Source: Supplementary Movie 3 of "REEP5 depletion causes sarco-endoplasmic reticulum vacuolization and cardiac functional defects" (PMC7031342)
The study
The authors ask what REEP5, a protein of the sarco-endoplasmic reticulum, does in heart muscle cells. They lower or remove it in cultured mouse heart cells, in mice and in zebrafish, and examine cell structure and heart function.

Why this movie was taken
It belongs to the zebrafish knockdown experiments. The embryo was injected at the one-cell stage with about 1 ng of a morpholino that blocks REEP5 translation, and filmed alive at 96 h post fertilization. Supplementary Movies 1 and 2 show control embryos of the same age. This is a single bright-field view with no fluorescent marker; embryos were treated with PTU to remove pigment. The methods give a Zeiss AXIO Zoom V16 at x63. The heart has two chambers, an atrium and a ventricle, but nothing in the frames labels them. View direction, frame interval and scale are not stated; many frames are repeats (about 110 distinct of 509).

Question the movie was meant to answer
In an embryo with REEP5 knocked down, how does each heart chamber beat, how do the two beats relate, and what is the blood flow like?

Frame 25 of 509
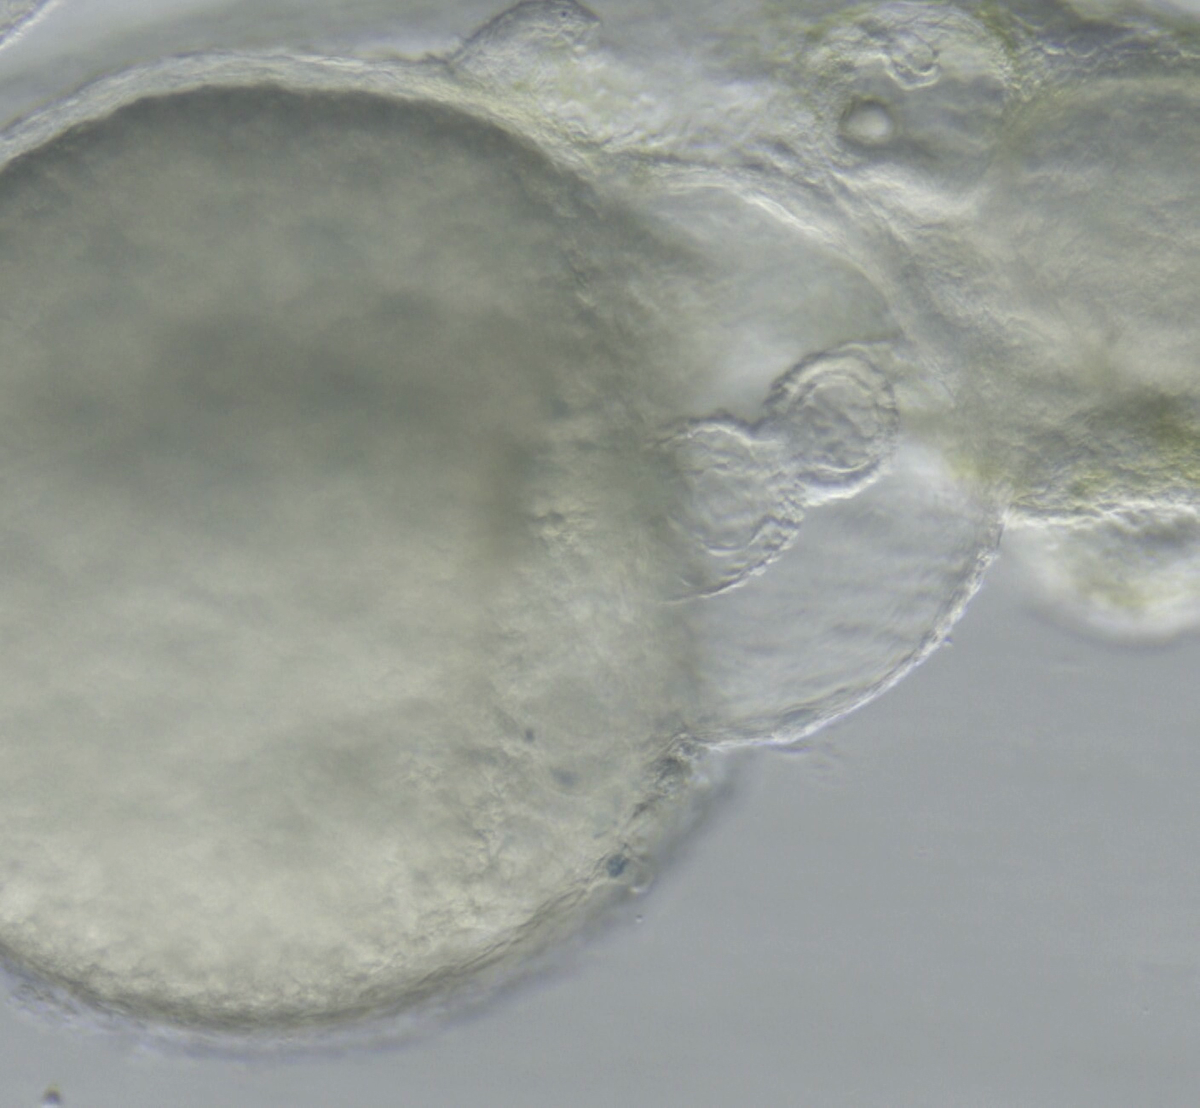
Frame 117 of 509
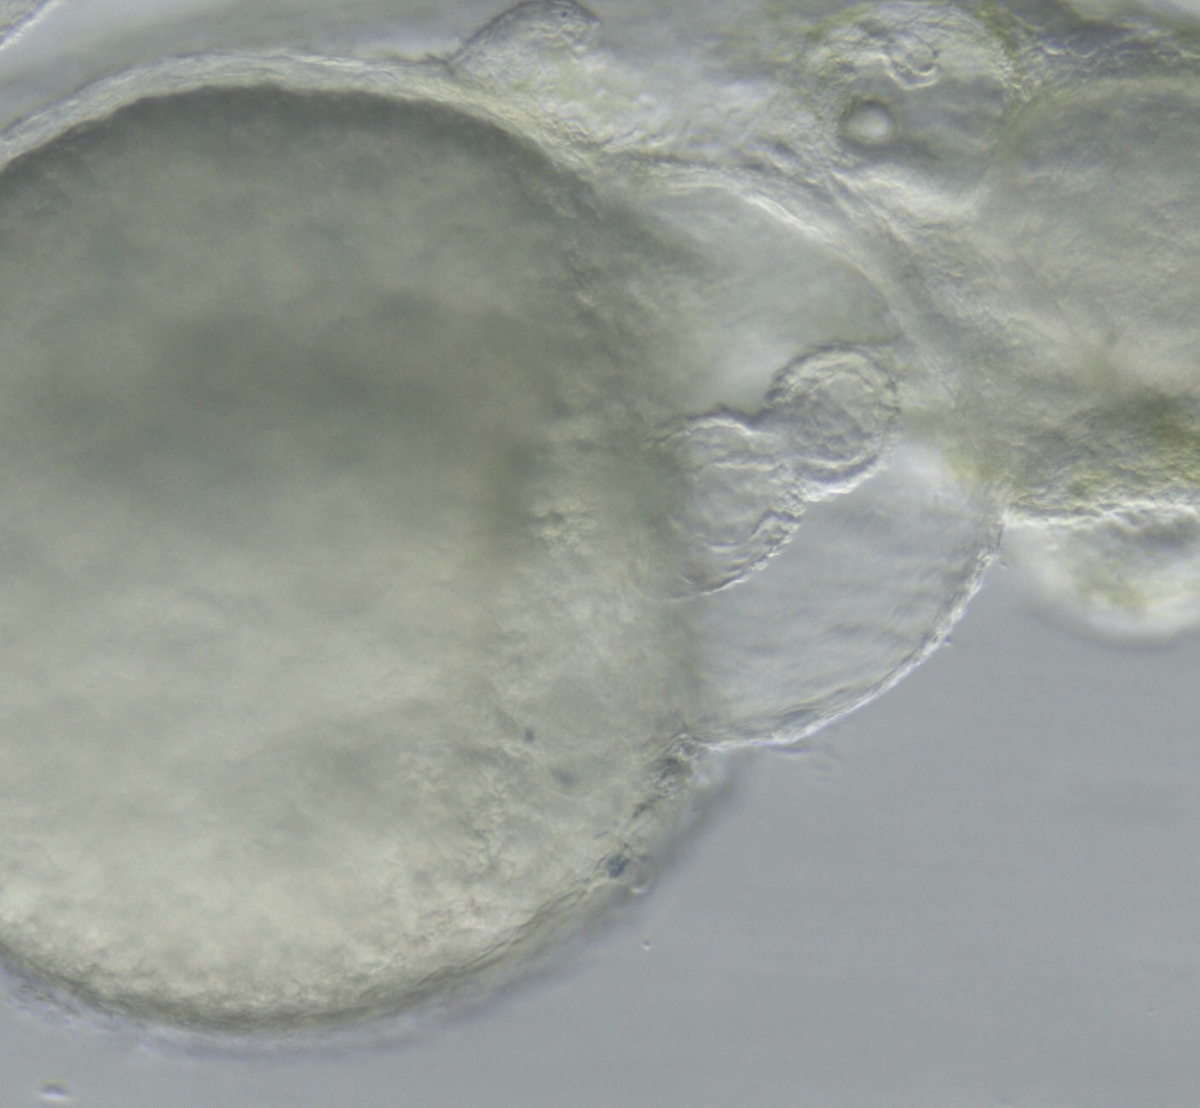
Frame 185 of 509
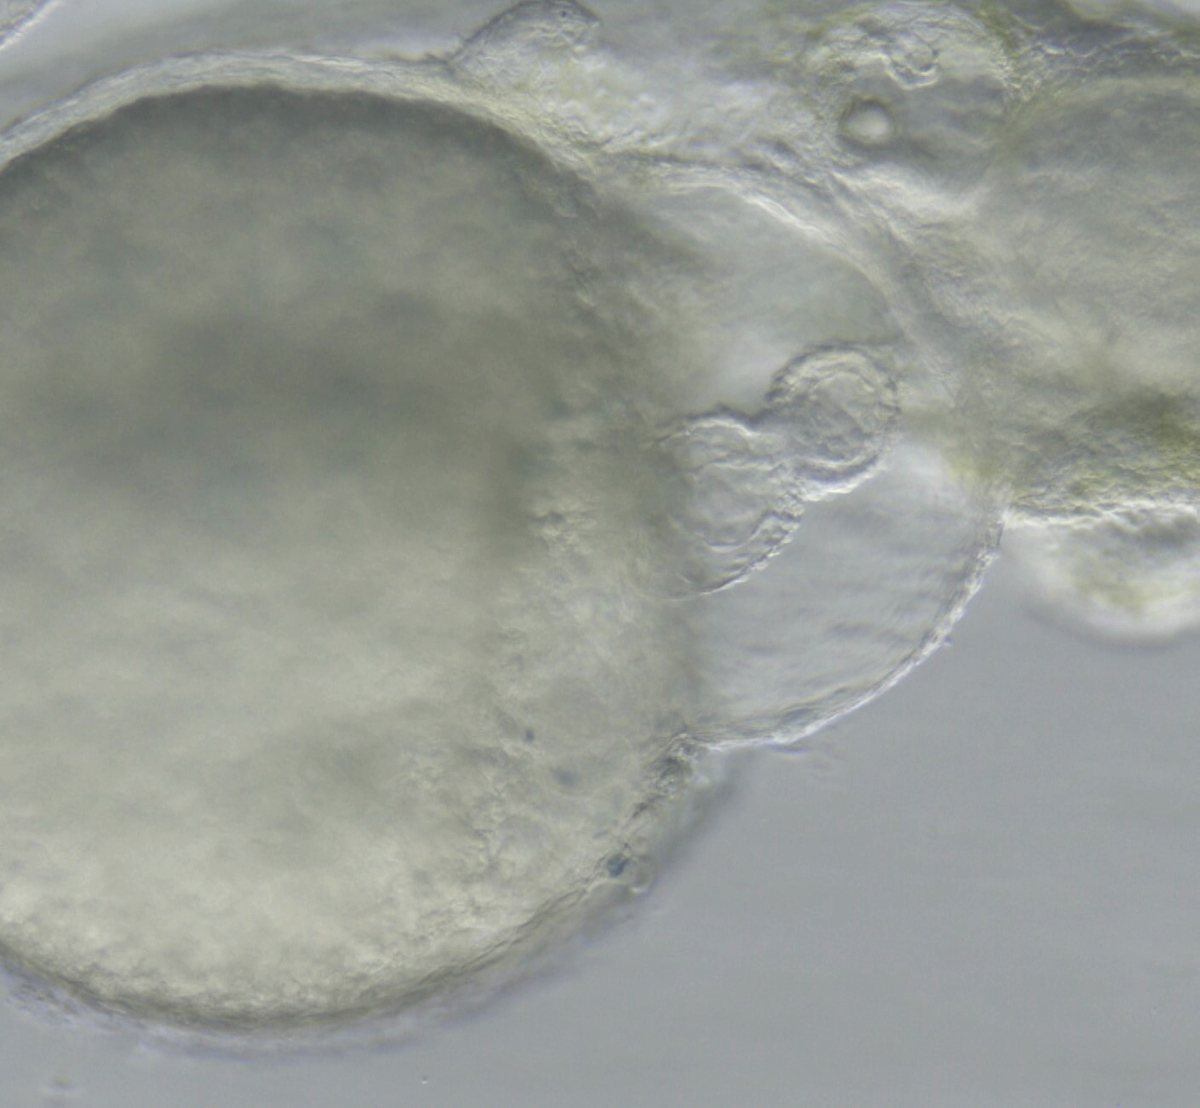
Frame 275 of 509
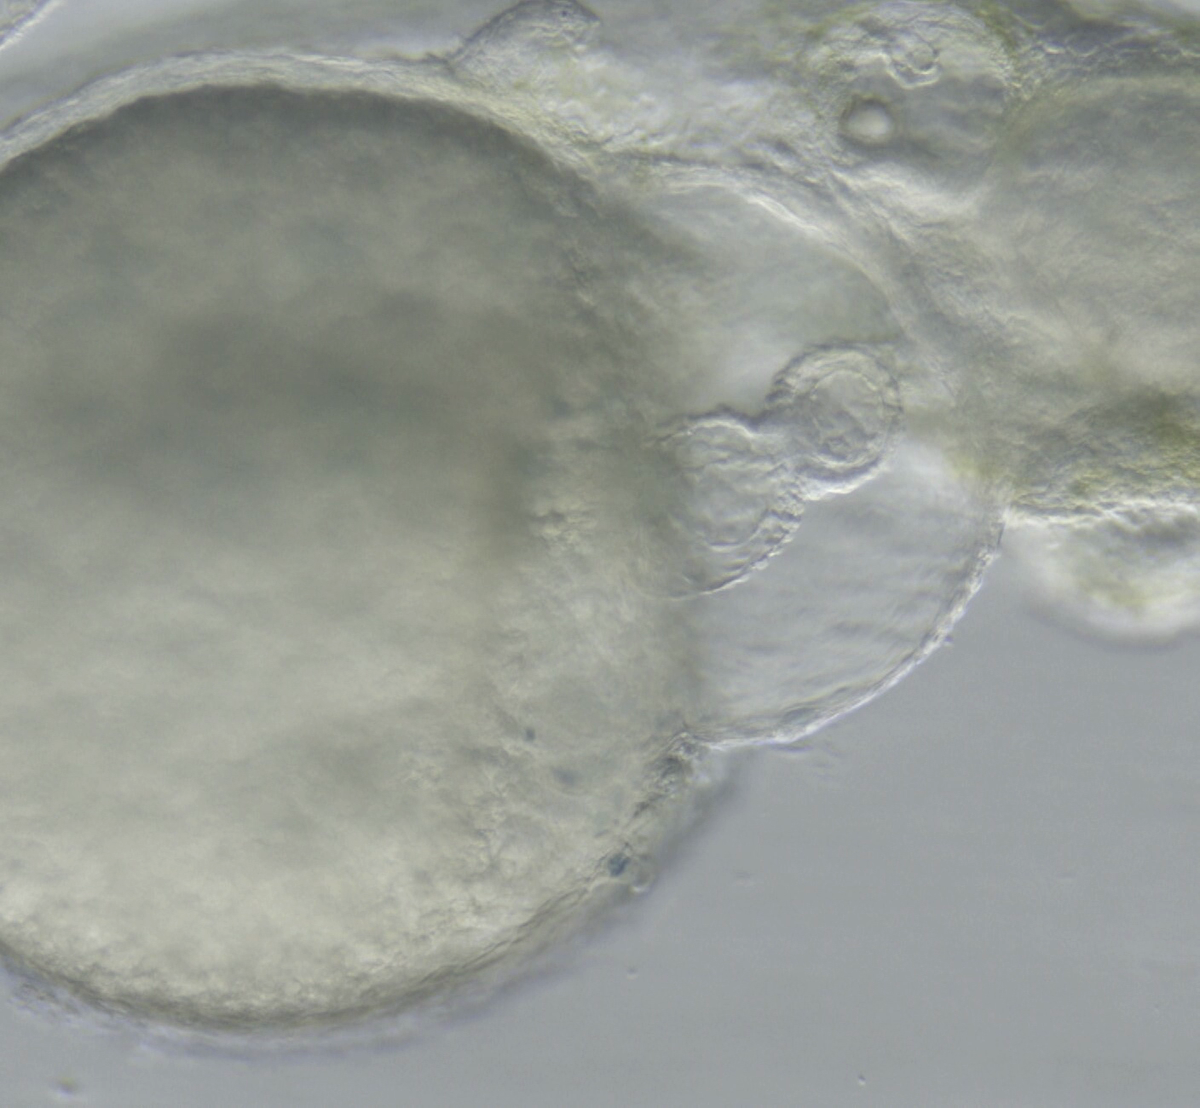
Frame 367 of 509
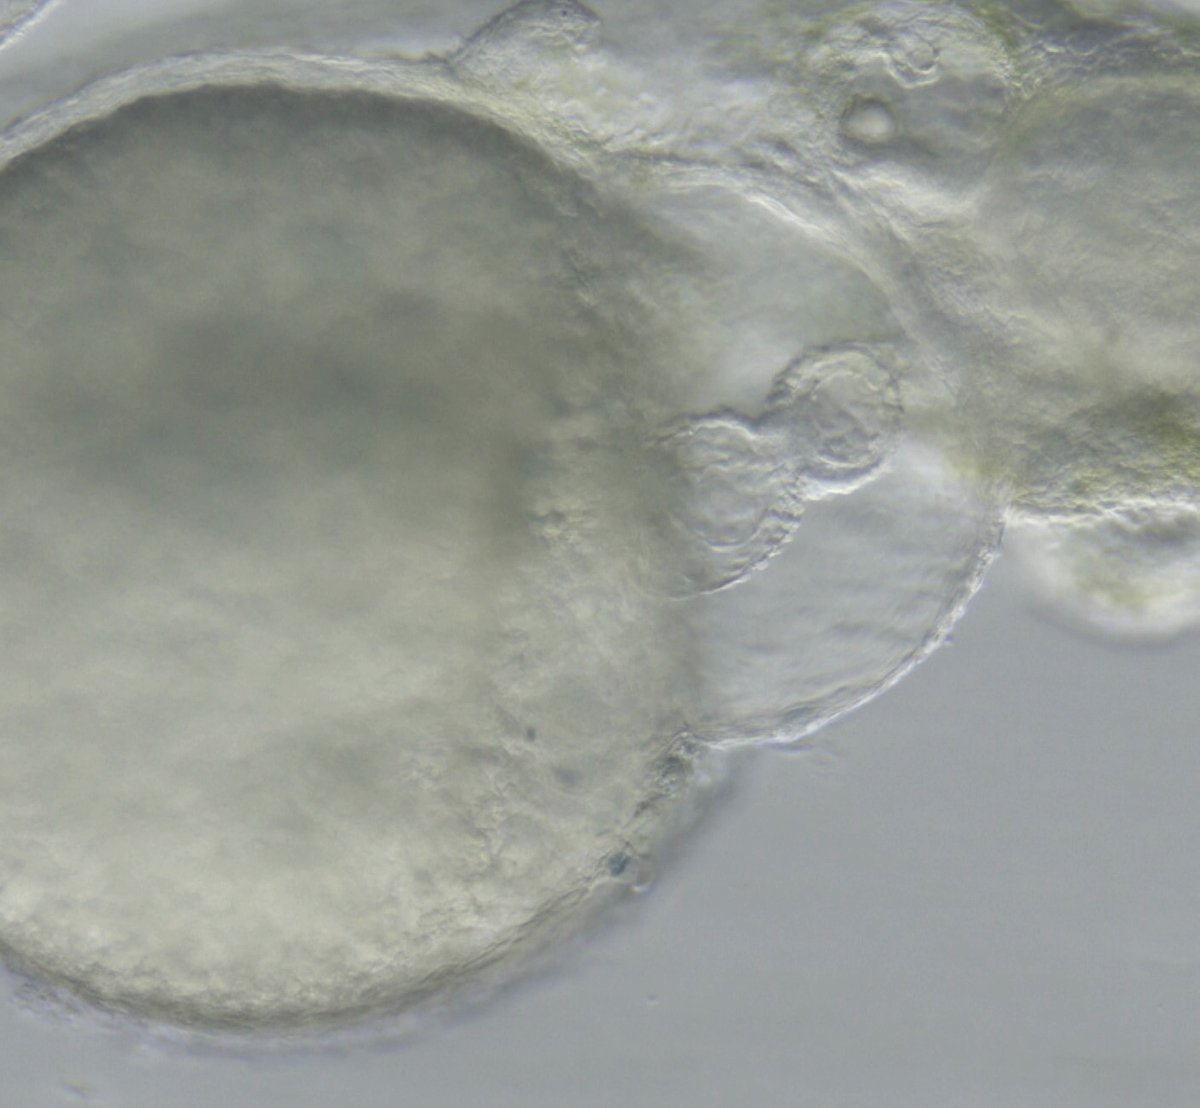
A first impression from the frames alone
Fixed three-to-one atrioventricular rhythm, held for the whole film. The frames show the ventricle's outer wall starting to draw in near frames 25, 92, 164, 232, 299, 371, 438 and 505, while the atrium contracts about every 23 frames. Every squeeze comes soon after an atrial beat and the next two atrial beats are unanswered. A ventricle with an independent pacemaker should drift relative to the atrium, so locking favours selective conduction. The unusual part is stability: I see no slide to two-to-one, to four-to-one or to full block. Inference: some recovery process in the canal or ventricle lasts between two and three atrial periods. If REEP5 loss slows calcium retrieval or prolongs repolarisation, it could set that time, but nonspecific morpholino effects could too.

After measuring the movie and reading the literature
Heart's lower chamber answers every third beat
In one REEP5-knockdown zebrafish the ventricle squeezes once for every three atrial beats through all seven cycles filmed, as the paper already says; at the second skipped beat the ventricle is pushed slightly outward in 7 of 7 cycles, while a very weak squeeze at the first skipped beat cannot be ruled out.

Not tested, and not testable on these files: voltage or calcium, the effect of pacing, and a second morphant. The conclusions below concern the movement of one heart over seven cycles.

A healthy zebrafish ventricle beats once per atrial beat. Here it beats once per three. The film holds 106 evenly spaced distinct images. The fitted ratio is 3.007 +/- 0.004, and three atrial beats fall in 6 of 6 intervals between measured ventricular peaks, or 7 of 7 with the last squeeze judged by eye. The squeeze follows an atrial peak by 1.6 to 2.3 images in 7 of 7. The first reader's observation is therefore confirmed.

Fixed is slightly too strong. The delay lengthens by about half an image over the film (p = 0.035). That is below the sampling step and overlaps a late drift of the picture, but it counts against perfect locking. By simulation, an unrelated pacemaker would stay this close to 3:1 in about 4 to 8% of cases.

The reader asked whether small contractions follow the dropped beats. At the second dropped beat the ventricular wall moves outward in 7 of 7 cycles, by 1.8 to 4.6 pixels, with no net squeeze after it. At the first dropped beat it moves outward in 0 of 7, and a small inward dip of 1.4 to 2.4 pixels follows in 7 of 7, against 6 to 18 for the true squeeze. The dip could be late relaxation, tethering or a very weak contraction. I cannot tell which.

Selective atrioventricular block remains the simplest explanation. The proposed recovery time and the link to calcium or repolarisation are untested. In larvae given terfenadine the ventricle stays contracted during the missed beat of a 2:1 block; that is not what happens at the second missed beat here, which does not exclude a long action potential.

No 3:1 pattern was found in 5 of 5 other movies (controls, crispants and the injected germline mutant), using coarse regions.

The source paper already states the 3:1 ratio, suggests heart block and reports mRNA rescue. Figures 7 and 8 show no trace of this morphant. The peer review file plots a morphant whose traces look small and irregular, so this regularity may not represent the group. Supplementary Fig. 6 was not supplied. The result is real, reported, and of low novelty; only the delay, drift and wall-direction measurements are added.

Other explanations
1. Independent ventricular pacemaker near one third of the atrial rate (about 0.07). For: the delay slope, p = 0.035. Against: small drift; a ratio drawn evenly from 2.5-3.5 stays within 0.15 atrial cycle over seven cycles in 4% of draws, and within 0.30 in 8%.
2. Ventricular pacemaker entrained by atrial push or stretch (about 0.06). For: atrial beats move the ventricle outward at the second skipped beat, 7 of 7. Against: no direct test.
3. Ventricle excited every time but contracting fully on one of three (about 0.06). For: 7 of 7 small inward dips after the first skipped beat. Against: no net inward movement after the second, 7 of 7. The dips may instead be late relaxation or atrial tethering.
4. Sampling artefact (about 0.01). Alias rates would be at least 0.79 cycles per image, implausibly fast at ordinary camera rates (inference).
On cause, separately: REEP5 loss itself versus secondary effect of an unlooped, oedematous heart or morpholino off-target. mRNA rescue and the REEP6 control favour specificity; this film does not separate a secondary effect.

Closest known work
Nearest: PMC7031342, the source (opened): same movie, same 3:1, block suggested. Left as new: only drift and delay numbers and wall direction at skipped beats.
PMC8533351 (opened): terfenadine larvae, 2:1 block (ratio 0.51 +/- 0.11, 94%), ventricle stays contracted at the missed beat. Here 3:1, and outward movement at the second missed beat.
PMC5090966 (opened): miR-19b morphants, longer action potentials, 2:1 block in 25% with terfenadine; different gene, drug needed.
PMC10969970 (opened): popdc1 mutant adult hearts, 2:1 block on pacing or isoproterenol.
PMC7278519 (opened by passage): REEP5 commentary; no 3:1 in passages returned.
PMC3925185 (not opened, abstract only): breakdance, about 50% heart rate reduction.

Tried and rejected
Repeated frames or aliasing as source of the ratio: rejected. Small contractions at the second skipped beat: rejected for net wall movement in 7 of 7. Small contractions at the first skipped beat: NOT rejected. My first draft said no inward movement above about 1 px and linked both skipped beats; the per-cycle count made me narrow that. Beat-by-beat coupling test: inconclusive, n = 6. Absolute heart rate: not attempted, no frame interval. Blood flow: not measured.

